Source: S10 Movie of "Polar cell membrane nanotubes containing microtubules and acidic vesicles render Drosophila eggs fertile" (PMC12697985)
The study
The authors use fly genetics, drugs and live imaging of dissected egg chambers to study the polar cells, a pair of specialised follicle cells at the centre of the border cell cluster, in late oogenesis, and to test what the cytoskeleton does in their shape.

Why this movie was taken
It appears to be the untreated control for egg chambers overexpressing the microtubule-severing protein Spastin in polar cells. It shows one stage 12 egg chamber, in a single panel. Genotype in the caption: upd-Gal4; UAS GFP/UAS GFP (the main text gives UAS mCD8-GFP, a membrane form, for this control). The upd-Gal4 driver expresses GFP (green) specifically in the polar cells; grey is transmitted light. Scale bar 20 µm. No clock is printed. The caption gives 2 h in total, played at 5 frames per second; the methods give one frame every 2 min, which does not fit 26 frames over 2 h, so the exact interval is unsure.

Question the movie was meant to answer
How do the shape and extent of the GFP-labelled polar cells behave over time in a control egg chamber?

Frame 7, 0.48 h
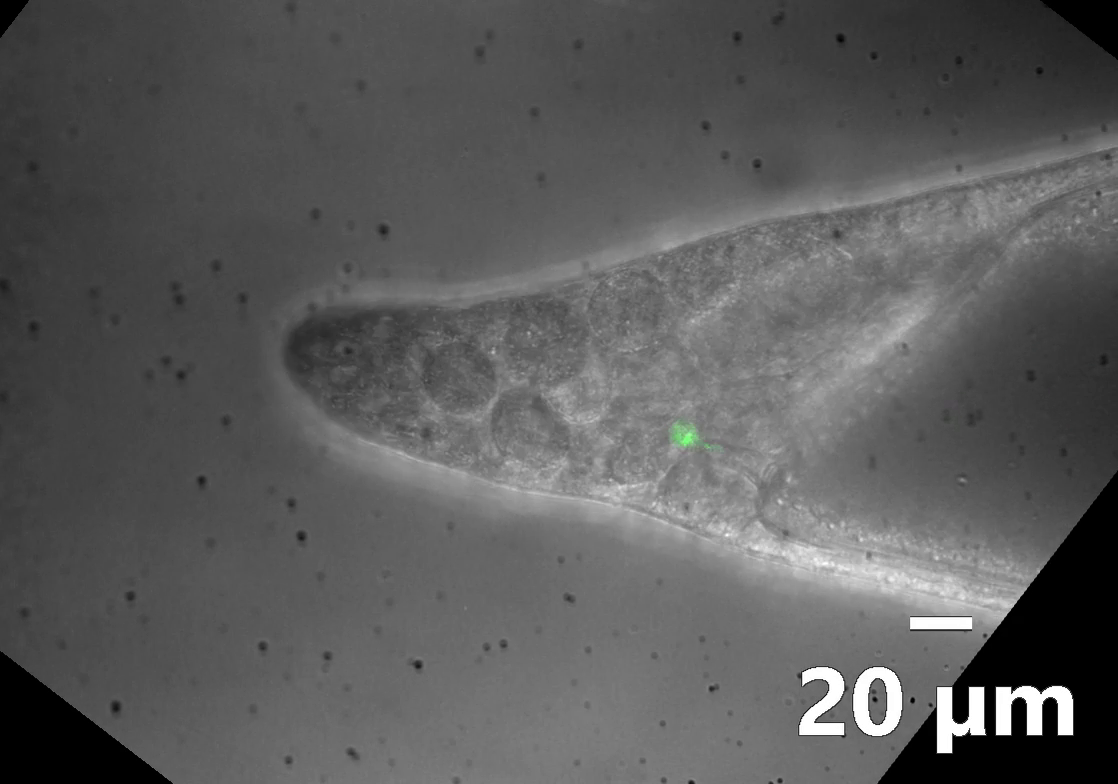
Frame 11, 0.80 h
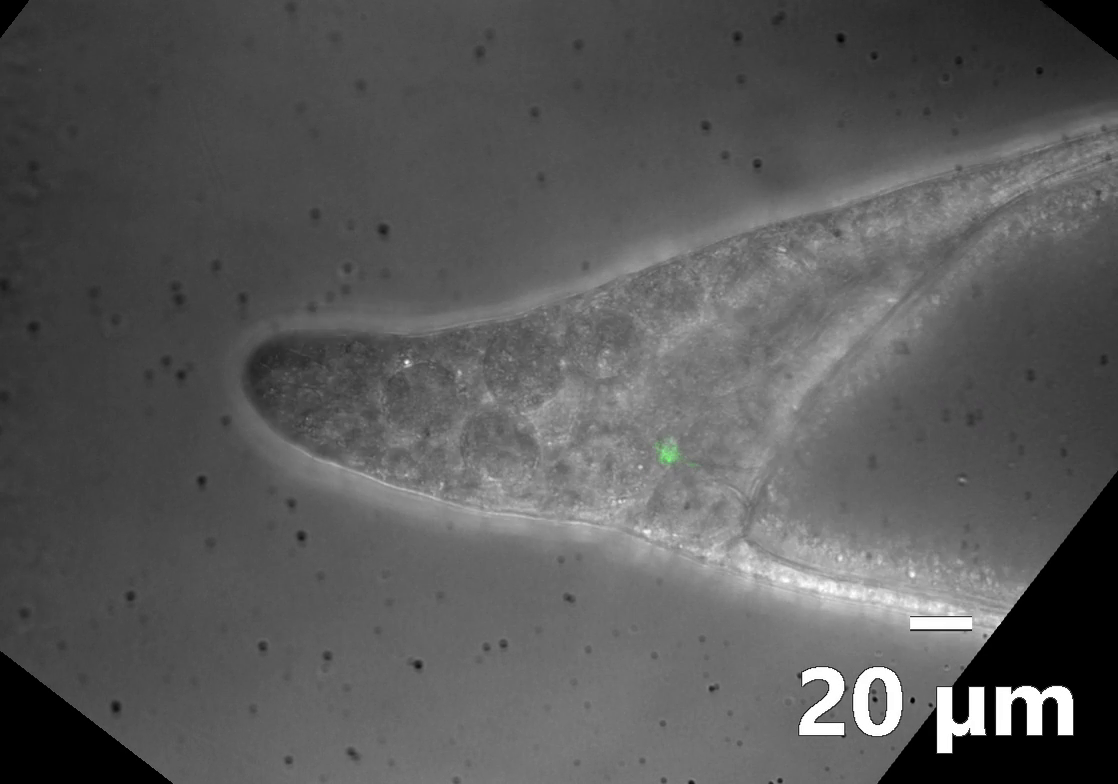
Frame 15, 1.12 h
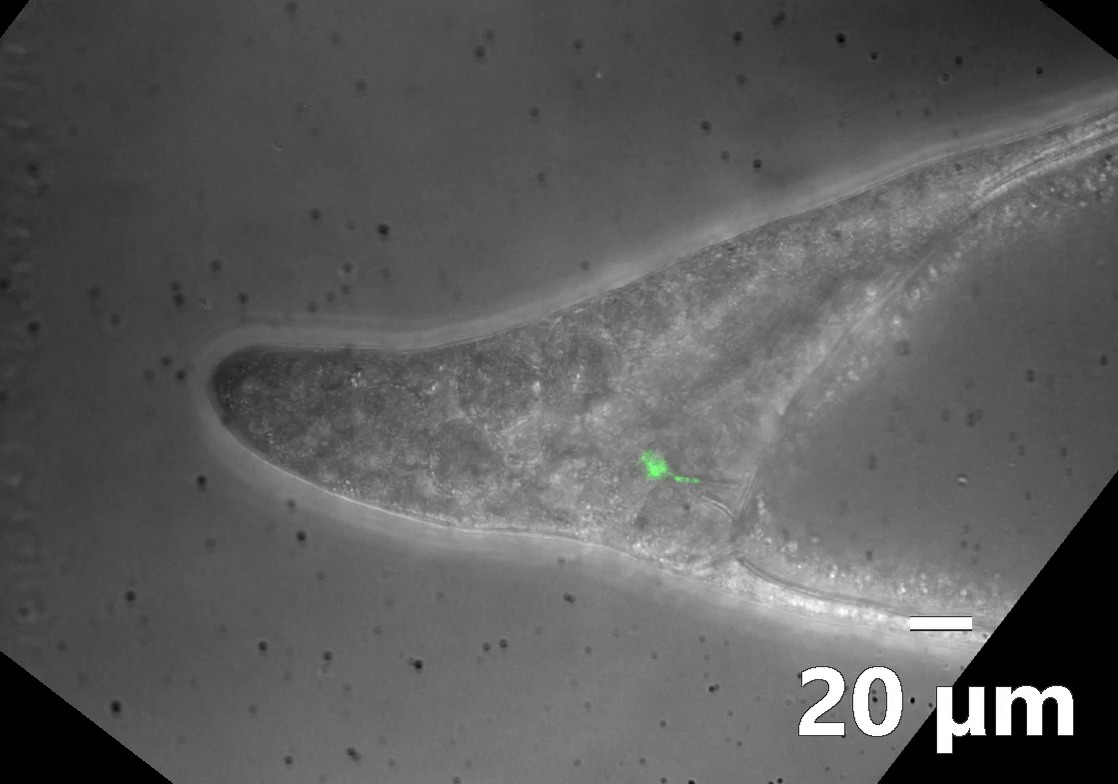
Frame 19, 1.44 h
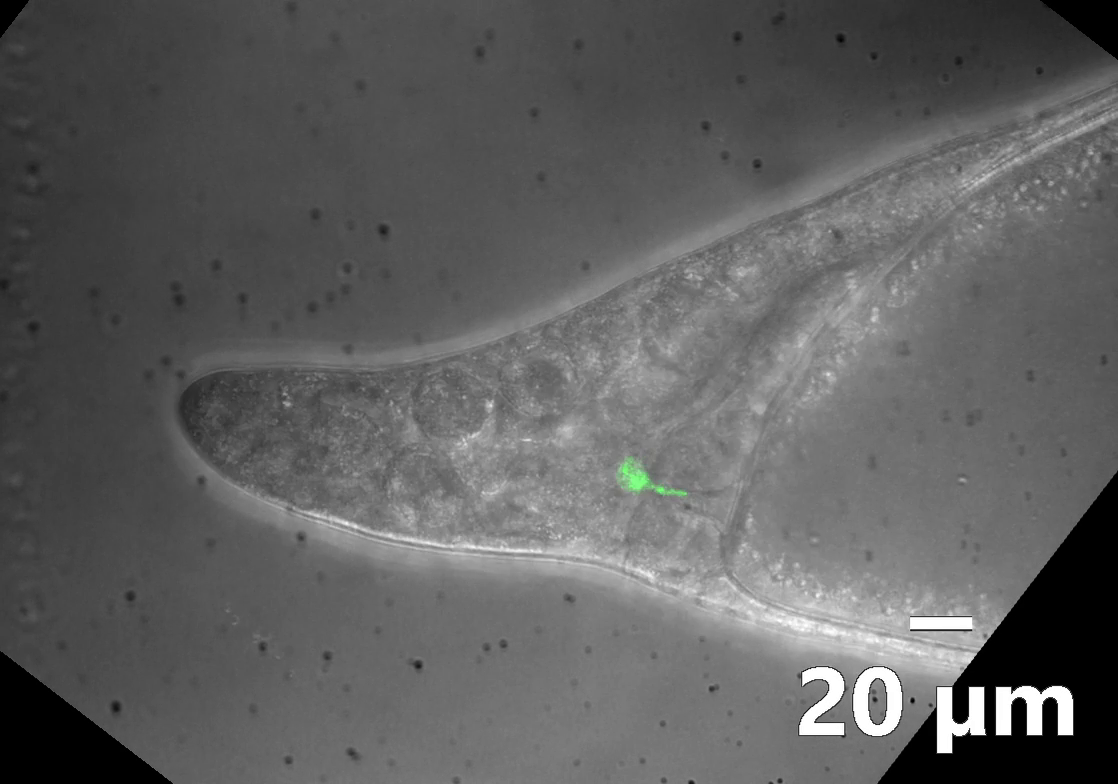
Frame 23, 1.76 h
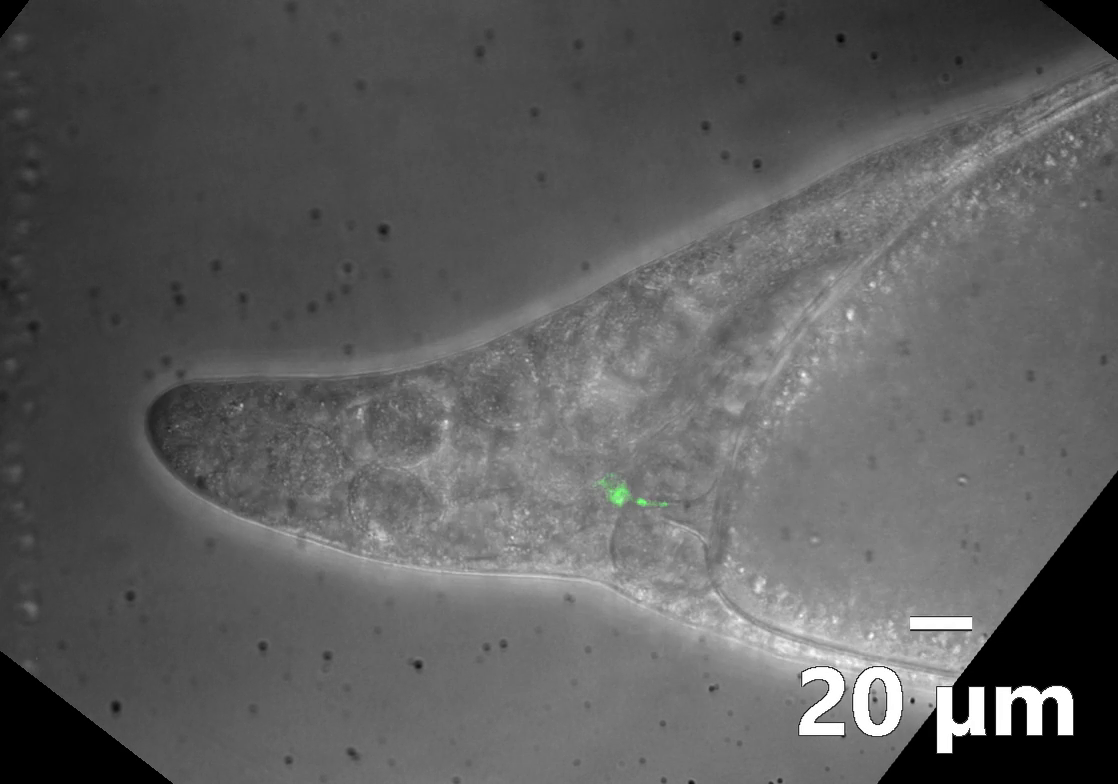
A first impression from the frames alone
The process may lengthen because the cell bodies are drawn away from a held tip. Seen: between about 0.88 and 1.44 h the process gains a few µm while its tip stays about 16 µm from the oocyte margin and the bodies move 2-3 µm away from that margin. The nurse cell contents in front of the bodies travel anteriorly much faster. Inference: the tip could be anchored in the forming canal while anterior tissue flow pulls the bodies, so part of the elongation would be passive towing rather than tip growth driven from inside the cell. The amounts are near the limit set by changing focus.

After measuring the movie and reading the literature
Cell process lengthens partly as bodies back away
In one fly egg chamber, for about 35 minutes, the thin process that helps form the sperm-entry channel grew by about 2 µm mostly because its cell bodies shifted away from the egg margin while its visible tip hardly moved, but what caused this, and how general it is, was not shown.

The polar cells form a thin process that helps make the sperm-entry channel of the fly egg. The first reader proposed that it lengthens as the cell bodies are drawn away from a held tip. Nothing here tests force or anchoring: there is no 3D tracking, laser cut or label on neighbouring cells.

The stated observation holds in frames 12-19 of this one egg chamber. The process gained 2.3-2.4 µm. The bodies receded by 1.8-3.1 µm (centroid), 1.7-3.0 µm (neck) and 3.0-4.2 µm (rear) against two landmarks, while the tip gap changed by +1.1 or -0.6 µm. Most of that lengthening is therefore body recession.

It cannot be extended safely to the whole movie. Against the membrane junction, the bodies recede 7.3 µm over 26 frames and the tip never approaches. Against the margin at process height, frames 9-26 show the tip gaining 1.6 µm and the neck receding only 2.4 of 4.4 µm of growth. The margin turns upright during the movie, so the result depends on the landmark.

Other controls help only in part. Of two with a measurable margin, both have a stretch with a flat tip gap and receding body centroid, but neither passes every check. In S3 the rear of the bodies does not recede, so the bodies may be changing shape. In S6 one of three landmarks disagrees. Both also have stretches in which the tip closes in. S9 is uninformative.

Towing by nurse-cell flow is weakly supported: recession does not follow the anterior stretch in time. Growth of micropyle-forming cells, active elongation or body reshaping could do as well. A dark line lies between tip and margin, but its identity is unknown.

The paper shows this egg chamber in S5 Fig and the S3 control in S3 Fig, plotting length only. It describes growth toward the oocyte, draws the cluster farther away at later stages without comment, and reports long processes from detached clusters, which weighs against a required anchor.

Retrograde extension is established in zebrafish olfactory axons; I found no report for polar cells. What is left is a modest new case of a known kind, seen for eight frames of one egg chamber. 3D tracking with labelled border cells and margin, then laser cutting, would decide it.

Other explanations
(1) Cells building the micropyle between oocyte and cluster push the bodies forward. For: the cell beside the process bulges and enlarges; Fig 1A draws a cell column filling the gap. Against: those cells are unlabelled and no force was measured. About 0.35. (2) Nurse-cell flow tows bodies from a held tip. For: anterior stretch. Against: timing. About 0.2. (3) Ordinary active elongation, with the tip gaining on the margin while the whole cluster drifts. For: tip gap -1.6 µm on landmark B, and tip approach in parts of S3 and S6; polar-cell microtubules needed. Against: too small to account for frames 12-19. About 0.35 over the whole movie. (4) Body reshaping: the cell bodies taper and feed length into the process. For: S3 rear does not recede. Against: in this movie the rear does recede, +3.0 to +4.2 µm. About 0.25 as a contribution. (5) GFP tip is not the real tip. For: dark line beyond it; faint GFP threads ahead in S6 and S2. Against: no GFP on the line here. About 0.3. (6) Focus, tilt or rotation. It affects frames 8 and 11, and rotation of the margin clearly changes the result by landmark. About 0.2 as the source of most of the effect.

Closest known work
PMC5561127 (opened) is nearest: zebrafish olfactory axons lengthen retrogradely as bodies move passively away from tips attached to the brain, proved by ablation and drugs. Same geometry; differs in cell, animal and proof. What is left as new is only a 2D measurement of that geometry for part of one fly polar-cell movie. PMC12697985 (source, opened): same egg chamber, length only. PMC10112906 (opened): centripetal follicle cells shift anteriorly when nurse cell dumping begins (mean 23 µm, n = 7); a possible mover of the cluster, polar process not treated in the passages read. PMC6400498 (opening of abstract only): worm dendrites drawn out when their tips are carried by moving epidermis. PMC3898071 (opening of abstract only): tip cells anchor fly renal tubules. No micropyle paper separating tip and body movement was found; the search reaches only open titles and abstracts.

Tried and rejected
Whole-movie claim that body recession explains all the lengthening: made from landmark A, withdrawn because landmark B gave about half and an advancing tip, with the margin visibly turning. Landmark B may itself slide along the margin, so neither is treated as true. Uniform affine stretch: overall ratios 1.33 (compartment) and 1.28 (bodies) agree, but tip gap 1.14 and process 1.54 do not, nor do the time courses. Anterior stretch against recession: 0.23, p = 0.26. S3 rear: no recession, +0.6 ± 0.6. S6 frames 41-91: tip closes in on both landmarks. S9: automatic margin detector jumped between edges and was dropped; patch track 30.2 to 30.0 µm, so it cannot separate the models. Neck in frames 1 and 3 is unreliable (blurred body), so the frame 1-26 neck fit is not used. Automatic dark-minimum margin detection gave scattered values and was not used. S3 landmark in early frames and at 17-18 jumped.

